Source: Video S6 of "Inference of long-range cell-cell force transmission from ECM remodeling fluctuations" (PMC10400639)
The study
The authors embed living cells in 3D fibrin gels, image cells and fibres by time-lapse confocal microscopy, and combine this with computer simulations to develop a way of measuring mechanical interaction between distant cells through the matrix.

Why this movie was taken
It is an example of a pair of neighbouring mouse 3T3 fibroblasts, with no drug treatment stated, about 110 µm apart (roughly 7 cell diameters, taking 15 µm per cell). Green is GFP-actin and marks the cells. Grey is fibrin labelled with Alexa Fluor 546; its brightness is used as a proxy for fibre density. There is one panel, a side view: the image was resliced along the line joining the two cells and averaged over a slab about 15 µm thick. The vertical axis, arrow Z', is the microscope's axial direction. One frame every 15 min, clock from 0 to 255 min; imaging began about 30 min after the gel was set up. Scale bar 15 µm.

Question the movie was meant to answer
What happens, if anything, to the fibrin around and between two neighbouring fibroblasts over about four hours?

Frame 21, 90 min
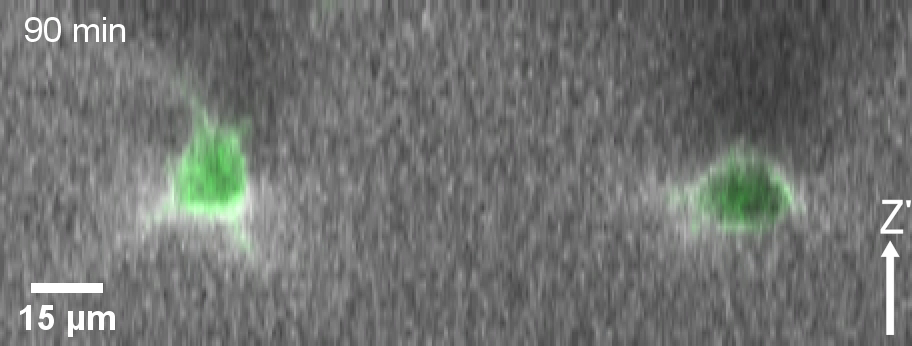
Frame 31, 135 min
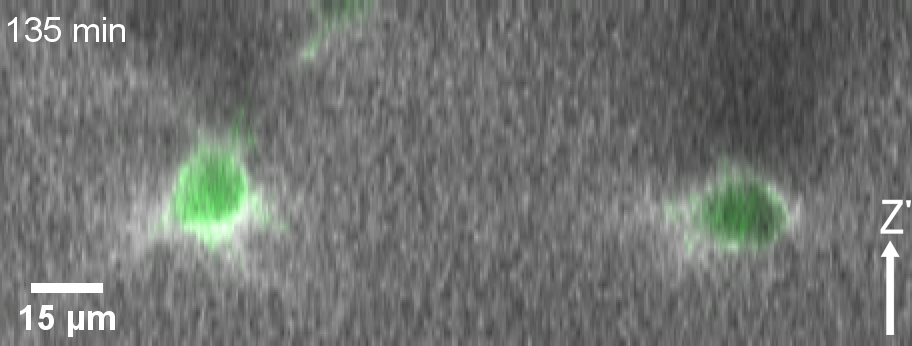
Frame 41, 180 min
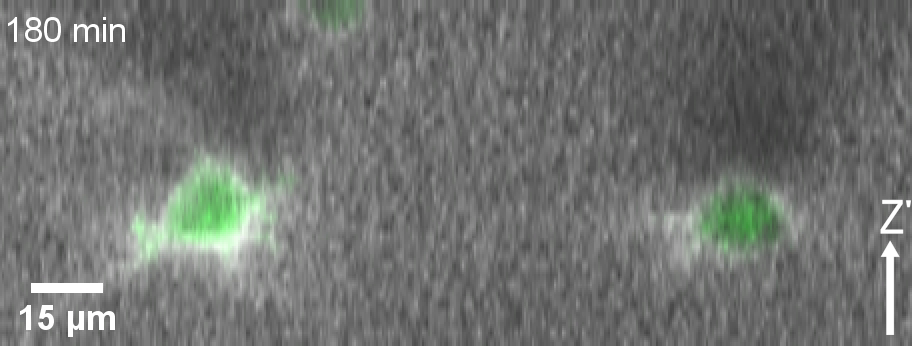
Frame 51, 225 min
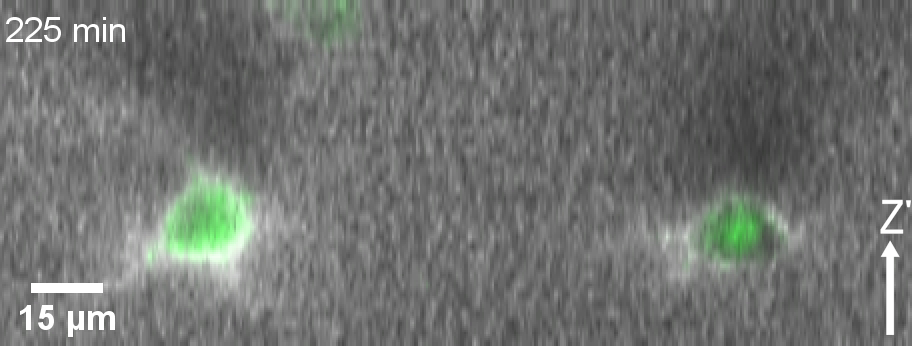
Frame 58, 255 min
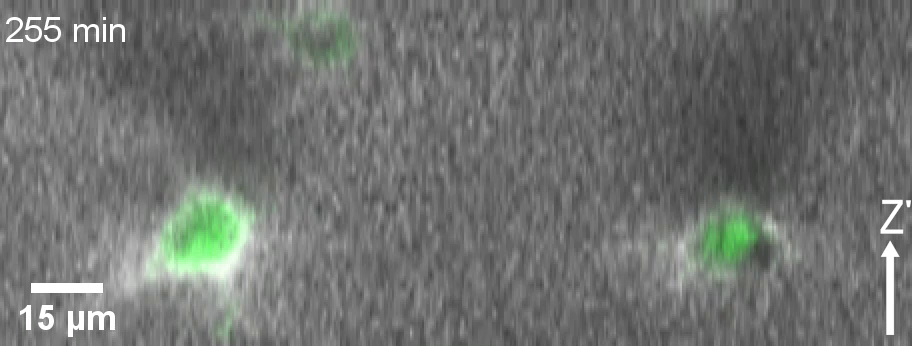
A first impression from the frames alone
Actin condenses and vacates the far side of the cell's cavity, while the fibrin wall stays in place. Seen: GFP-actin gathers into a bright central focus from about 150 min, and a dark pocket opens on the far lower side, distinct at 240-255 min, with a fibrin edge still beyond it. Earlier measurements in the notes give nearly constant total GFP-actin. Inference: the cavity may be plastically set and fail to close as the actin withdraws. The actin moves toward the neighbour side, which also has the deeper halo, so this could be rear release before a move toward denser matrix. An actin-poor bleb, displaced nucleus or vacuole, or declining health are equally open.

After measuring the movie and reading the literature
Fibroblast shrinks away from its gel pocket's wall
In one of the two fibroblasts in this movie, actin draws into a compact ball during the last two hours and a small dark gap opens at the far wall of the hole it occupies in the fibrin gel; shrinkage away from a hole the gel was cast around is the simplest reading, but whether the gap is empty, and why the cell compacts, is untested.

What is untested comes first. There is no membrane, nuclear or viability dye, the picture averages 15 µm, and the movie stops at 255 min. Whether the pocket is empty, why the cell compacts, and whether the fibrin is plastically set therefore cannot be decided.

What is seen, in 1 of 2 cells. From about 150 min the right fibroblast's actin compacts: total signal in the slab is nearly unchanged, the peak doubles, and projected area falls from about 150 to 93 µm². The left cell shows no gap, though its area also dips at 225 min. Between the right cell and the far lower wall a region poor in actin and fibrin opens, about 8-10 µm² at 240-255 min. It appears under all twelve threshold pairs then, always on the far side; before 225 min its onset depends on threshold. The wall beyond stays about 1.4 times background and, after drift correction, lies within about 2 µm of its earlier place, although the correction is weakest in the last two steps.

What it may mean. Both edges withdraw, about 3.6 µm far and 1.9 µm near, and the centroid hardly moves: lopsided shrinkage, not a step toward the neighbour. The gel set around suspended cells, and the hole is 13.8 µm wide in the first frame, so it could outlast shrinkage without plastic setting (inference). Mitosis fits poorly with the one division visible, in Video S3. Early death and reversible rounding both fit. Against simple emptying, an actin-poor patch is already there at 120-135 min, so a bleb or vacuole keeps about 30%. The grey channel may carry some actin signal: it does in S3, and weakly here at 255 min.

Repeats. None accepted in three measurable movies: S3 was clean, S4 left was a measuring error by eye, and S4 right and S7 left were uninformative because the measure fires on halo or shadow there.

Source and literature. Fig. 7F shows the same final image, pocket included, without comment; Fig. 7G runs on to about 450 min but cannot date the pocket. The nearest paper opened, PMC6472805, already shows fibrin staying remodelled when cell forces are removed. What remains new is a single example of familiar behaviour. Its modest practical point is that one cell of the paper's 'no band' example was compacting by the last frame shown (inference about relevance).

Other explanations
(a) Actin-poor bleb, vacuole or displaced nucleus fills the pocket: about 30%. For: actin-poor far-side patch within an actin rim at 120-135 min. Against a nucleus: only about 3.5 µm across with almost no actin in front or behind in a 15 µm slab (inference). Deciding test, a membrane/nuclear dye, cannot be run.
(b) Rear release before migration to the neighbour: about 6%. For: larger far-side withdrawal. Against: near edge also withdraws, centroid shift about 0.7 µm. Later frames not available.
(c) Mitotic rounding: about 4%. In the one division seen (S3, n=1) area is kept or grows, signal rises and no gap appears.
(d) Artefact (slab geometry, bleed-through): about 5%. Constant total is against slab loss and bleaching. Both channels were excited at 488 nm, and in S3 the bright midline also shows in the grey channel, so bleed-through or overlay mixing exists in the series; in this cell grey does not follow actin within the cavity at 0-225 min (r -0.07 to -0.54) but is weakly positive at 255 min (r 0.32). This could exaggerate the pocket's darkness in grey; it cannot make the actin loss.
Plastic setting of the wall: neither tested nor needed.

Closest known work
Nearest opened: PMC6472805 (passages): collagen and fibrin stay partly, irreversibly remodelled after the cells are lysed. Same: fibrin around a cell need not spring back. Different: whole-cell lysis and measured displacements, against a spontaneous one-sided gap in one live-imaged cell. What is left as new: only the single example of the gap itself. PMC10400639 (source, passages and Figs 3, 7): the same cell pictured, not described. Abstract only, not opened: PMC6863396 (rear retraction in 3D matrix), PMC6175826 (matrix plasticity and migration channels), PMC3430301 and PMC7644884 (apoptotic shrinkage), PMC7887597 (mitotic pushing in collagen). A targeted search for the same laboratory's work on division in fibrin did not return it.

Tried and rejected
Registration library call failed, replaced by direct correlation. Mitosis compared with the S3 division, unlikely. S4 left void rejected by eye. Translocation to the neighbour not found. Void measure judged unreliable for S4 right and S7 left, without inspecting each frame. Bleed-through within this cell: mostly not supported, weakly positive in the last frame, and present in S3. Separate note, not scored: the S3 single cell appears to divide after about 400 min, later than the 252 min in Fig. 3B.

